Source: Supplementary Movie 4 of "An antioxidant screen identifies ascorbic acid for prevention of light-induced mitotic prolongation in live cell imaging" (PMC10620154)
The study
The authors ask how excitation light affects dividing human cells during fluorescence live imaging, and test whether antioxidants added to the medium change this.

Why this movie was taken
It compares imaging intervals, with and without ascorbic acid. Cells are RPE1 (non-transformed human diploid line) stably expressing H2B-mNeonGreen (green, chromosomes) and γ-tubulin-mRuby2 (TUBG1, red, centrosomes). Three panels: left, control, one stack every 3 min; centre, short-interval, every 30 s; right, short-interval plus 500 µM ascorbic acid. The light setting for the short-interval condition is described as equivalent in intensity to the low-light 3-min condition. Spinning disk confocal, 40× oil objective; frames appear to be maximum projections of z-stacks. The printed clock is in minutes, from -6 to 30; T=0 is nuclear envelope breakdown in the cell followed. Display brightness and contrast may differ between panels. No scale bar is visible in the frames seen. Text labels appear on the panels.

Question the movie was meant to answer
How does mitosis proceed, and how long does it take, in each of the three conditions?

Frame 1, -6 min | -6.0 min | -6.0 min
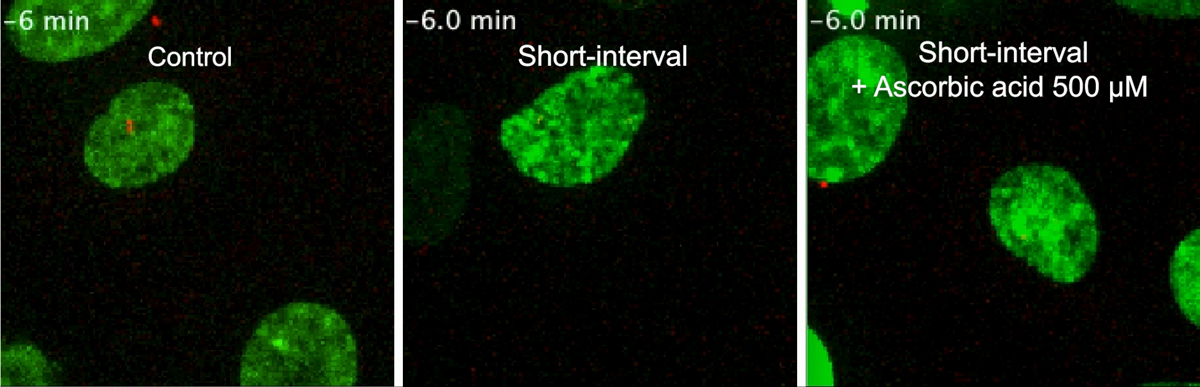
These RPE1 cells are about to enter mitosis: H2B-mNeonGreen marks the chromatin that must condense and be divided, and γ-tubulin-mRuby2 marks the centrosomes that nucleate spindle microtubules. Normally, Cdk1-cyclin B drives condensation and nuclear envelope breakdown. Microtubules then capture kinetochores, and the spindle assembly checkpoint delays anaphase until the chromosomes are properly attached, so time from breakdown to anaphase reports how smoothly attachment goes. Imaging every 30 s exposes cells about six times as often as every 3 min. Excitation light can generate reactive oxygen species, probably through the fluorophores and the cell's own flavins, and ascorbic acid, a scavenger, tests whether such oxidants disturb division.

Six minutes before breakdown, each followed nucleus is still a smooth-edged oval, so the envelope is probably intact. The chromatin is clumped in both short-interval cells, consistent with prophase condensation, and finer in the control, though display differences prevent ranking their progress. Centrosomes have duplicated by this stage in normal cells. In the control, γ-tubulin forms a small, short streak over the nucleus, perhaps a pair not yet far apart; the short-interval cell has two faint, separated spots, possibly centrosomes moving apart; the ascorbic acid cell has one weak spot over its nucleus, which could be a single centrosome or an unresolved pair. Mitotic timing cannot yet be compared.

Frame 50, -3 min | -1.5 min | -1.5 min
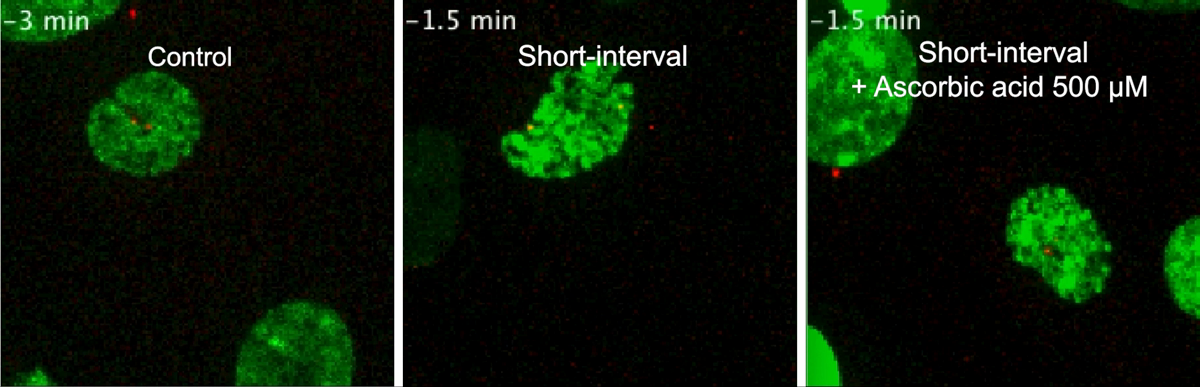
All three cells move further into prophase: condensin probably compacts the chromatin, as Cdk1 activity rises, into separate chromosomes still held in the nucleus. H2B changes from a diffuse or patchy texture to coarse grains and short threads with gaps between them. This builds gradually in both short-interval cells, and their nuclear outlines become ragged by -1.5 min; the control, only at -3 min, is finer-grained.

The centrosomes are placed differently. In the short-interval cell, two γ-tubulin spots lie at opposite sides of the nucleus, one in a deepening notch. In other cells, dynein and centrosomal microtubules dent the envelope before breakdown, which would fit. The control streak has resolved into two spots, still close together over the nucleus. The ascorbic acid cell shows one clear spot, with a much fainter one appearing nearby that is perhaps its partner. RPE1 cells on narrow adhesive lines usually bring their centrosomes to opposite sides of the nucleus before breakdown (PMC10791920), but centrosomes that look unseparated in a projection can lie at different depths (PMC5832872). So these differences may partly be viewing angle and cannot be assigned to light or antioxidant.

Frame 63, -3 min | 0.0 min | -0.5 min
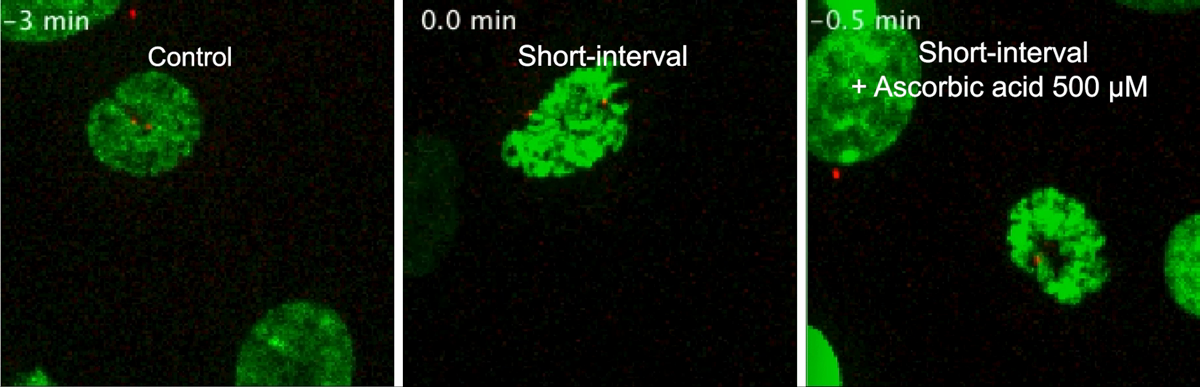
Both short-interval cells reach the end of prophase. In the cell without ascorbic acid, marked as breaking down its envelope at 0 min, chromosomes are probably no longer held to a nuclear boundary: finger-like arms now jut from the frayed edge, where the outline was more continuous. There is no envelope marker, so chromosome shape is the only sign of breakdown here. Its two γ-tubulin spots still lie on opposite sides, one in a cleft between the protruding arms, but they have come about a sixth closer since -1.5 min. The spindle can probably start from already separated poles, with microtubules now able to reach kinetochores.

In the ascorbic acid cell, still at -0.5 min, a chromatin-free gap opens over about a minute beside the γ-tubulin spot, leaving the chromosomes in a ring. A fainter second spot recurs a short distance from the bright one, so it is probably the partner centrosome. Centrosomal microtubules denting the envelope from above or below, or pushing chromosomes aside, would fit; space left by a dissolving nucleolus is another possibility.

The control shows the same -3 min stack, so it adds nothing yet.

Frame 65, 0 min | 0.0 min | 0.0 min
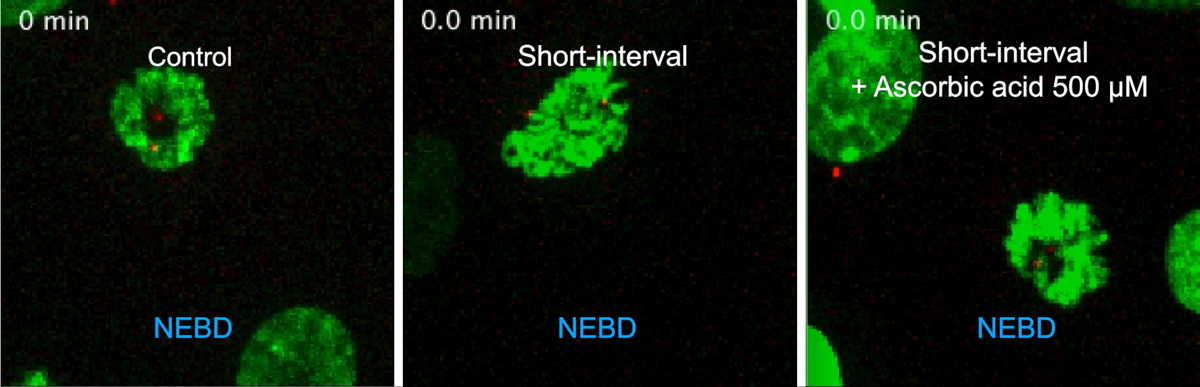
All three cells are now marked at nuclear envelope breakdown, the common zero for timing mitosis. In the control, chromosomes have gone within one 3-min interval from a fine-grained, filled disc to thick clumps in a ring around a nearly chromatin-free centre. One γ-tubulin spot sits in that centre and the other over the ring, about twice as far apart as before. The poles are probably still separating, driven by kinesin-5 sliding antiparallel microtubules, although a tilted pole axis would also look short here. In HeLa cells, chromosomes form such a ring or rosette around the nascent spindle when both centrosomes lie on the same side of the nucleus at breakdown, and kinetochores then first bind the sides of microtubules (PMC5832872).

The ascorbic acid cell keeps its ring, with a more jagged rim, and the faint second pole lies in the gap, slowly moving away from the bright one. Finding centrosomes at the opening in both cells favours microtubules clearing chromosomes over a lost nucleolus, without proving it.

The short-interval cell shows the same stack. Its poles are already wide apart across the nucleus and it has no ring, the arrangement that in HeLa cells sends chromosomes straight into or onto the spindle. The control's breakdown could have occurred up to 3 min earlier, against 0.5 min in the others.

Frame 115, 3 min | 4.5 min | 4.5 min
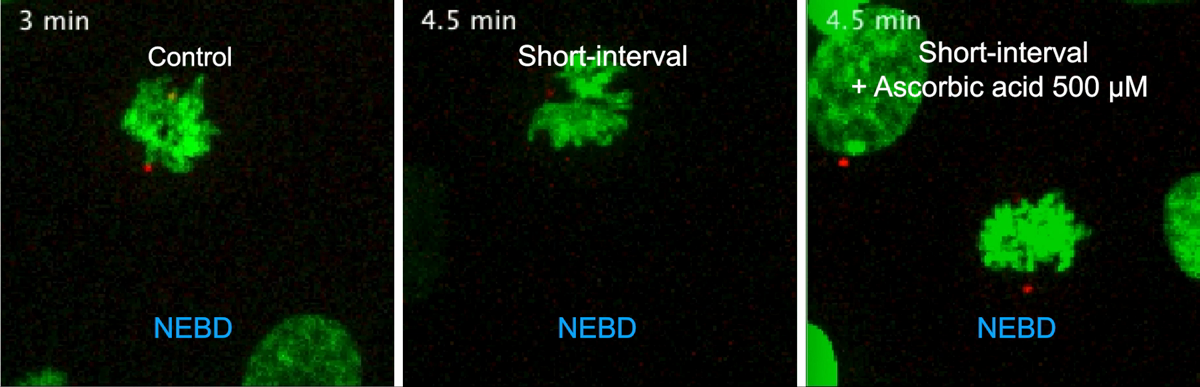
All three cells are in prometaphase, building spindles and drawing chromosomes between the poles. In the ascorbic acid cell, one γ-tubulin spot moves from the ring's opening to its rim by about 2 min and lies clear of the chromosomes by 4.5 min, with a faint spot at the opposite edge that is probably its partner. Meanwhile the ring closes into a ragged band across the axis between them, consistent with spindle elongation and chromosome congression. The control does much the same within one interval: its poles move to opposite sides, more than doubling their spacing, and its ring becomes a compact cluster with projecting arms.

The short-interval cell does the opposite. Its poles come together, to about three-quarters of their breakdown spacing by 1.5 min and probably less by 3.5 min, before the fainter one is lost over the chromatin. Its chromosomes pull inward with them, forming two masses separated by a deepening cleft facing the brighter pole. They may flank a spindle seen side-on. In U2OS and RPE1 cells an actomyosin network around the old nucleus contracts after breakdown and pushes chromosomes inward (PMC13258745), which would fit, as would a shortening or tilting spindle. This is not anaphase separation. H2B drops abruptly in the latest 30-s stack, in the interphase neighbour too, so this is an imaging change and not decondensation.

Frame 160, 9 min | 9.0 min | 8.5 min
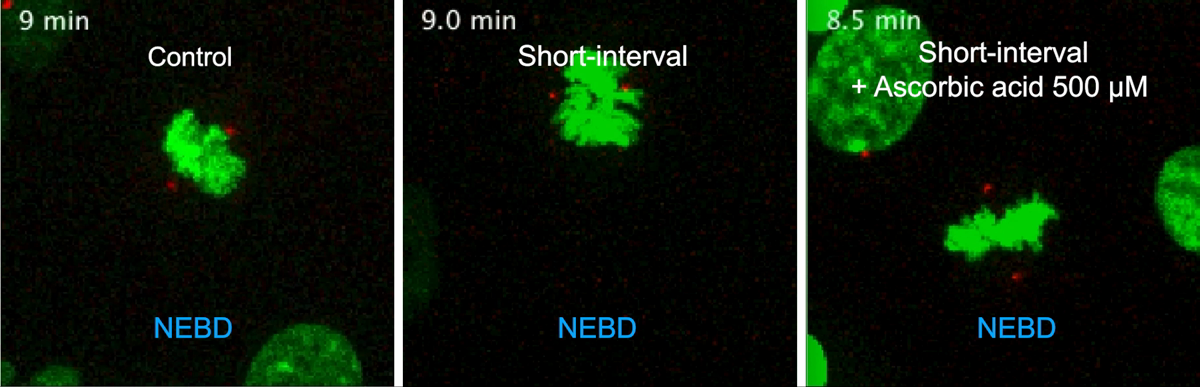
The control and ascorbic acid cells gather their chromosomes into a plate, while the short-interval cell lags. With ascorbic acid, the ragged band narrows steadily to a thin plate by about 8.5 min, half its thickness at 3 min, although arms still project. In the control, the cluster flattens by 6 min and is a compact band by 9 min. In both, γ-tubulin spots flank the plate on opposite sides, consistent with bipolar attachment and congression, probably helped by CENP-E and chromokinesins.

The short-interval cell's second pole is now clear, opposite the first, and both face clefts in the chromatin. This supports chromosomes flanking a bipolar spindle. The poles move apart again, by roughly a fifth between 5.5 and 9 min, probably as kinesin-5 lengthens the spindle. The masses draw closer, but chromosomes still span nearly the whole distance between the poles at 9 min. Oxidative damage could slow attachment, but so could ordinary variation between cells. No sister chromatids have separated, as expected if the checkpoint is still active.

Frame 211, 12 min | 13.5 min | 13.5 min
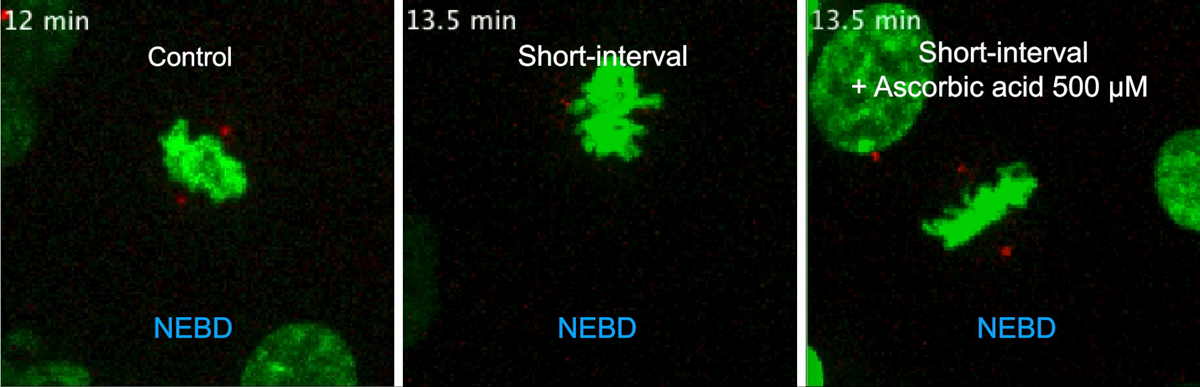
All three cells still hold their sister chromatids together while spindle forces tighten the chromosomes towards metaphase. In the short-interval cell, congression catches up: the two masses draw into a narrower column across the spindle by about 12 min. At 13.5 min arms still stick out towards both pole sides, the longest on the side of the second, fainter γ-tubulin spot, which appears on or beside that arm in several stacks. These are probably chromosomes not yet stably aligned, held near a pole, which could keep the checkpoint active.

With ascorbic acid, a looped arm extends towards one pole around 12.5 min and largely draws back by 13.5 min, leaving a thinner plate. Plate and poles turn together by roughly ten degrees at nearly constant spacing, so the whole spindle rotates, probably pulled by cortical dynein.

The control's chromatin now has a dimmer centre, probably a ring-shaped plate seen obliquely. Its pole spacing is unchanged, which argues against anaphase B elongation. The short-interval cell's slower alignment is clear, but its cause is not.

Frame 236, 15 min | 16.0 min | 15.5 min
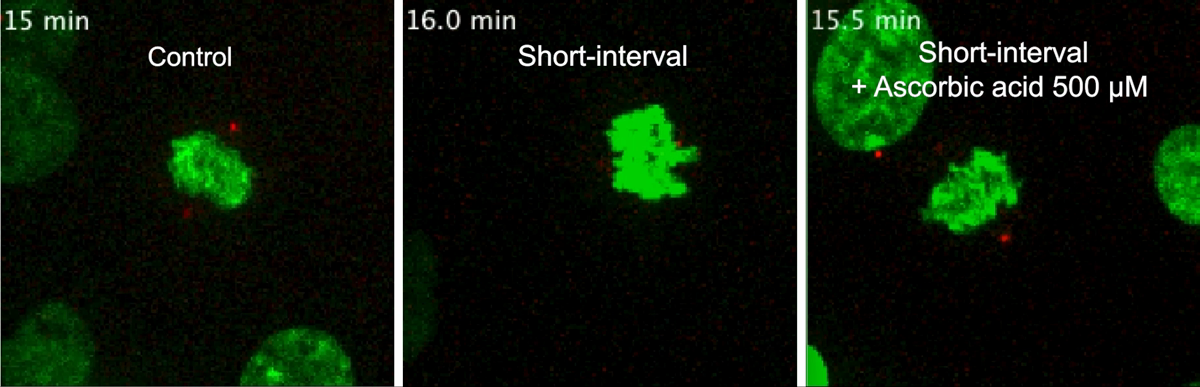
In the cell with ascorbic acid, the tight plate loosens, probably as its sister chromatids begin to part. It shortens and thickens by 15.0 min, then within 30 s spreads towards both poles, leaving a dimmer, streaky interior. Its poles also move about 15% farther apart between 14.5 and 15.5 min, as at the start of anaphase; a plate merely tilting towards the viewer should instead make the spindle look shorter. If this is anaphase onset, APC/C has freed separase to cut cohesin. No clean gap divides two sets yet.

The control's chromosomes pull in their projecting arms to form a smoother, compact mass, and its poles sit about a fifth further apart. Early spindle elongation or a change in spindle tilt could explain this; 3-min sampling cannot separate them.

The short-interval cell remains in prometaphase. Its arm towards the visible pole draws in by about 15.5 min, consistent with continuing congression, but two arms persist on the far side. Chromosomes and pole shift together while the neighbouring nucleus stays put, so the spindle or whole cell is moving.

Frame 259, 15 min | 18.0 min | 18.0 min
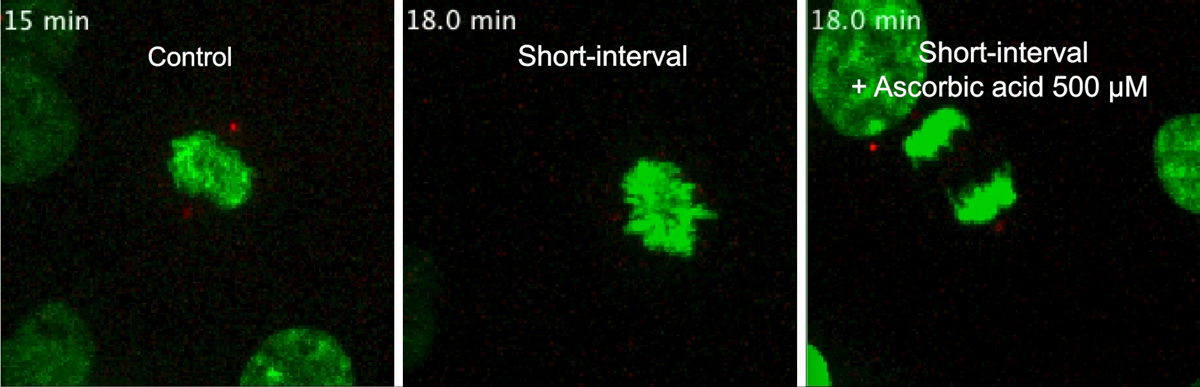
The cell with ascorbic acid is in anaphase: its sister chromatids part into two parallel sets by 16.0 min, placing onset at roughly 15.5 min after breakdown. APC/C has presumably removed securin and cyclin B, freeing separase to cut cohesin. The gap opens fastest at first and still widens at 18.0 min; the streaks between the sets, probably trailing chromosome arms, largely clear. One set moves much farther from the midzone's original position, towards the interphase neighbour, and its faint pole moves ahead of it. The poles spread by about a fifth between 15.5 and 17.5 min, so spindle elongation (anaphase B) adds to poleward pulling, and the whole figure probably shifts as well. The bright γ-tubulin spot beside the interphase nucleus has been there since before breakdown, apart from both spindle poles, so it is that neighbour's centrosome.

The short-interval cell has not separated its sisters at 18.0 min. Both poles reappear on opposite sides, supporting bipolarity, and one long arm draws in while another still projects past a pole. The chromosomes and spindle rotate and drift together. Unaligned chromosomes may still sustain the checkpoint.

The control shows the same stack.

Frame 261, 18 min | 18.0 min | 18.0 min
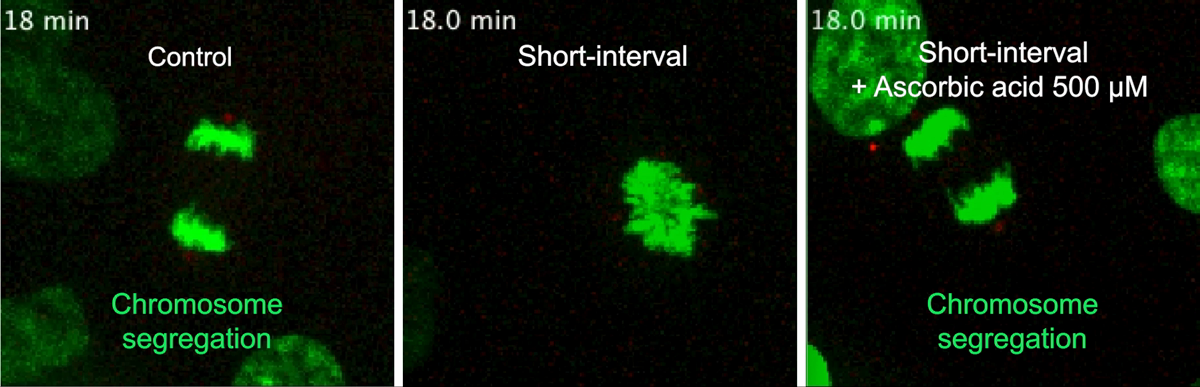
The control cell has entered and largely completed chromosome separation within a single 3-min interval: its one compact mass is now two narrow sets with a clear gap between them, so separase has presumably cut cohesin once the checkpoint was satisfied. Both arms of anaphase appear to contribute. Each set now lies close to its faint γ-tubulin spot, about half the earlier distance, which fits kinetochore fibres shortening (anaphase A). The poles themselves are about half again as far apart, which fits spindle elongation (anaphase B), although a tilted spindle levelling out could add to that. Short projections on the sides facing the midzone are probably trailing chromosome arms.

Coarse sampling at both ends puts the control's breakdown-to-anaphase time at roughly 15 to 21 min, compatible with about 15.5 min with ascorbic acid. The short-interval cells show no new stack, and the untreated one still holds its sisters together at 18.0 min. That delay fits light stress relieved by the antioxidant, but one cell per condition cannot establish it.

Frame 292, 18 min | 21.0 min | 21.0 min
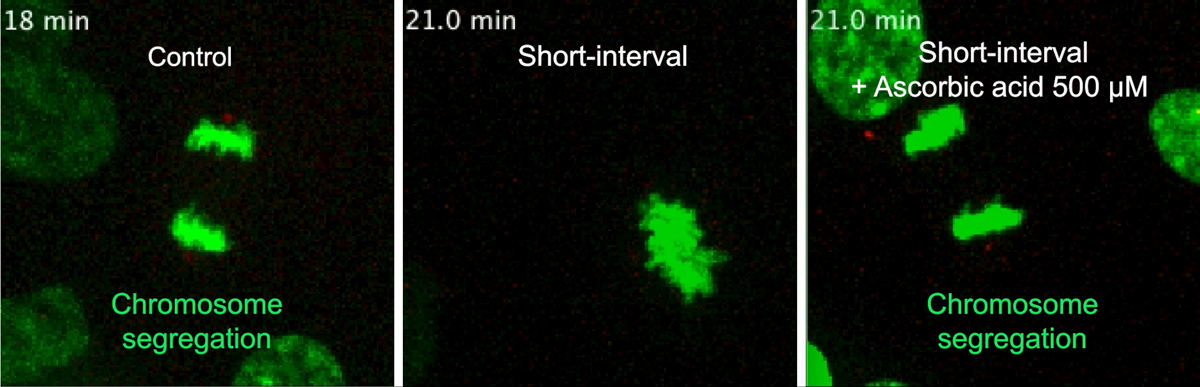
The short-interval cell is still in prometaphase at 21.0 min, with no parting of sister chromatids. Congression does advance: its broad chromosome mass narrows into a ragged, slanted band between two intermittently visible γ-tubulin spots. Their nearly constant spacing argues against spindle collapse. Arms on the side of one pole fluctuate in length but never fully draw in. One or a few chromosomes there may lack stable bipolar attachment, and even a single unattached kinetochore can sustain the checkpoint in other cells. The whole figure also keeps drifting.

In the ascorbic acid cell, anaphase nears its end. The distance between sister sets grows by roughly a quarter, almost all of it before 20 min and more slowly than at onset. Most of the net movement is by the set farther from the neighbouring nucleus, whose faint pole moves along with it, favouring spindle elongation (anaphase B). Trailing arms draw in, leaving smoother, compact bars. No nuclear reformation is evident.

The control shows the same stack.

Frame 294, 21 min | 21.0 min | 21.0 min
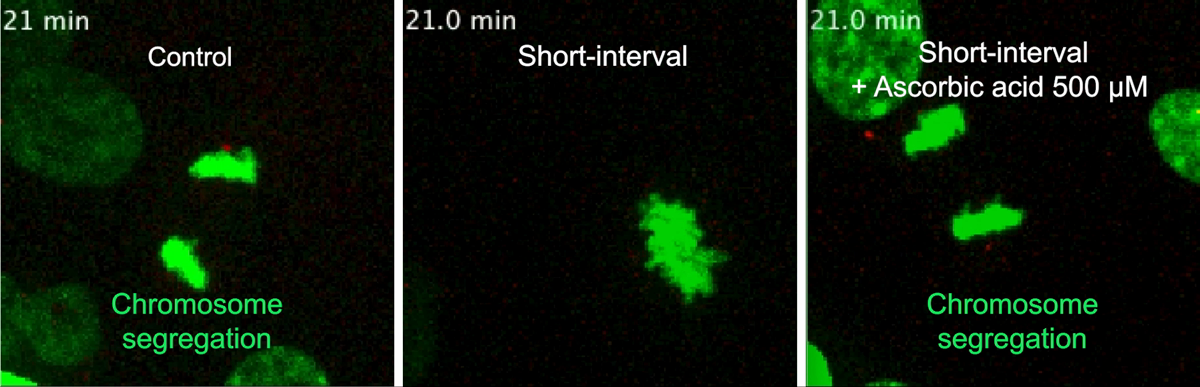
The control cell finishes anaphase and is probably passing into telophase. Its sister chromatid sets move only about a tenth farther apart in 3 min, so most of the separation was over by 18 min, which suggests that anaphase began nearer 15 than 18 min. The trailing arms have mostly drawn in, leaving smoother, denser bars. In other human cells, chromosomes compact and cluster at this stage, before a new envelope forms around them.

One γ-tubulin spot still sits against its chromosome set; the other is no longer clear. The sets are also no longer parallel: the one farther from the visible pole turns by roughly 25 degrees. The daughter halves may be tilting as the central spindle bends or a furrow closes, but no membrane or microtubule marker shows this. Both sets also shift together, while neighbouring nuclei move by different amounts.

Neither short-interval panel shows a new stack, so the delay in the untreated cell stands unchanged.

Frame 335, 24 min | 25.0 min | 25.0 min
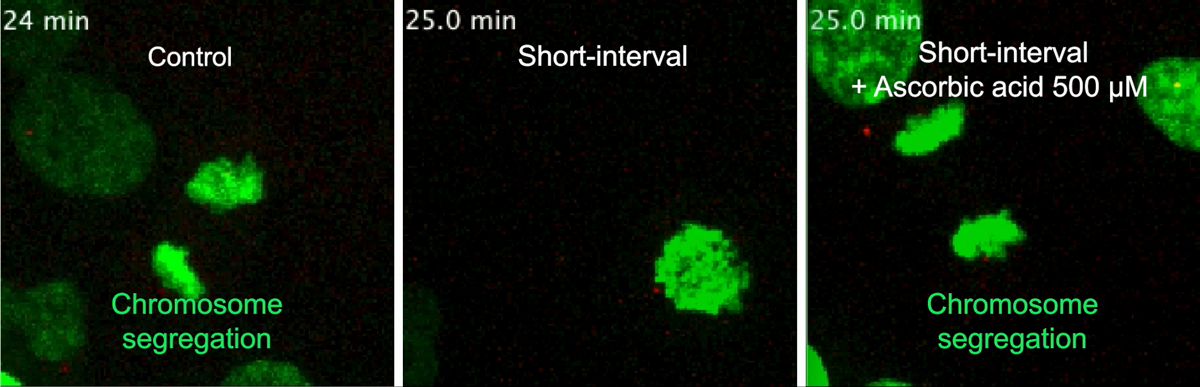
The short-interval cell, now 25 min past breakdown, has not visibly parted its sister chromatids. Its chromosomes first keep congressing: by 22.5 min the long arm on one pole's side has largely drawn in, leaving a straighter, fringed band. After about 24 min the band shortens and broadens, becoming by 25.0 min a nearly round, mottled disc with one γ-tubulin spot at its edge. The spindle is probably tipping, turning the plate face towards us, but anaphase onset is possible too, since the ascorbic acid cell's plate also spread before a gap appeared. Loss of alignment is a third reading.

In the control, one daughter set swells into a broad, dimmer, grainy mass while its sister stays a dense bar. Decondensation would normally affect both together, so that set has probably tilted. Its γ-tubulin spot, now faint, fits this: it lies over the chromatin, where at 21 min it sat on the outer, poleward side. The spacing of the two sets hardly changes, as expected once anaphase is over.

With ascorbic acid, the sets move about 12% farther apart, so slow elongation continues, while the outer set becomes thicker and more irregular. Neither pair shows a clear rounded daughter nucleus.

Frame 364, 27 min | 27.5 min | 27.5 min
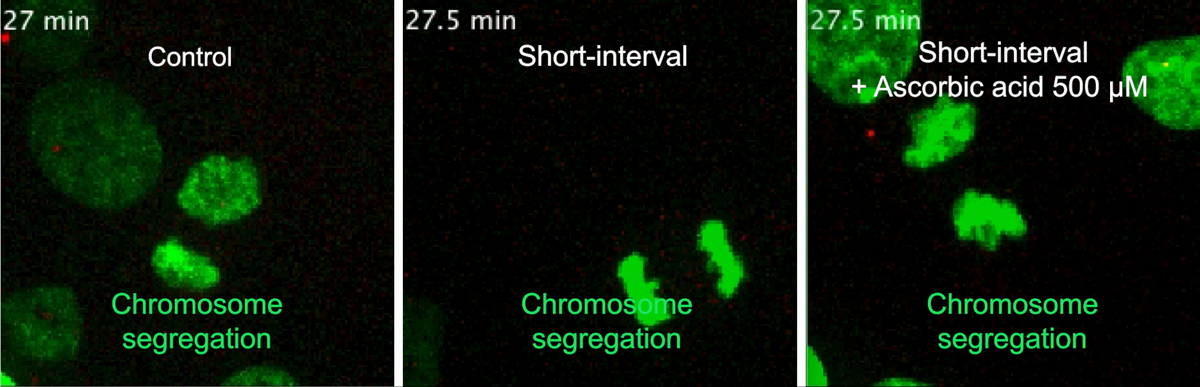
The short-interval cell finally enters anaphase, so its checkpoint has presumably been satisfied and separase released to cut cohesin. A cleft opens across the mottled disc at 25.5 min and two sister sets stand apart at 26.0 min, making the disc probably the start of separation, perhaps in a tilted spindle, and not lost alignment. The sets' spacing grows by roughly two-thirds by 27.5 min, fastest before 27.0 min. Trailing arms bridge the gap, then draw in, leaving no obvious lagging chromosome or bridge. Onset at about 25 to 25.5 min is some 10 min later than with ascorbic acid, so this cell was delayed but not blocked.

In the control, one set becomes a rounded, grainy mass and its sister also thickens and dims, making early telophase decondensation more likely than tilt alone. With ascorbic acid, both sets also broaden. In each pair the sets come about 15–20% closer, perhaps as the daughters rotate after furrowing, though neither furrow nor envelope is labelled.

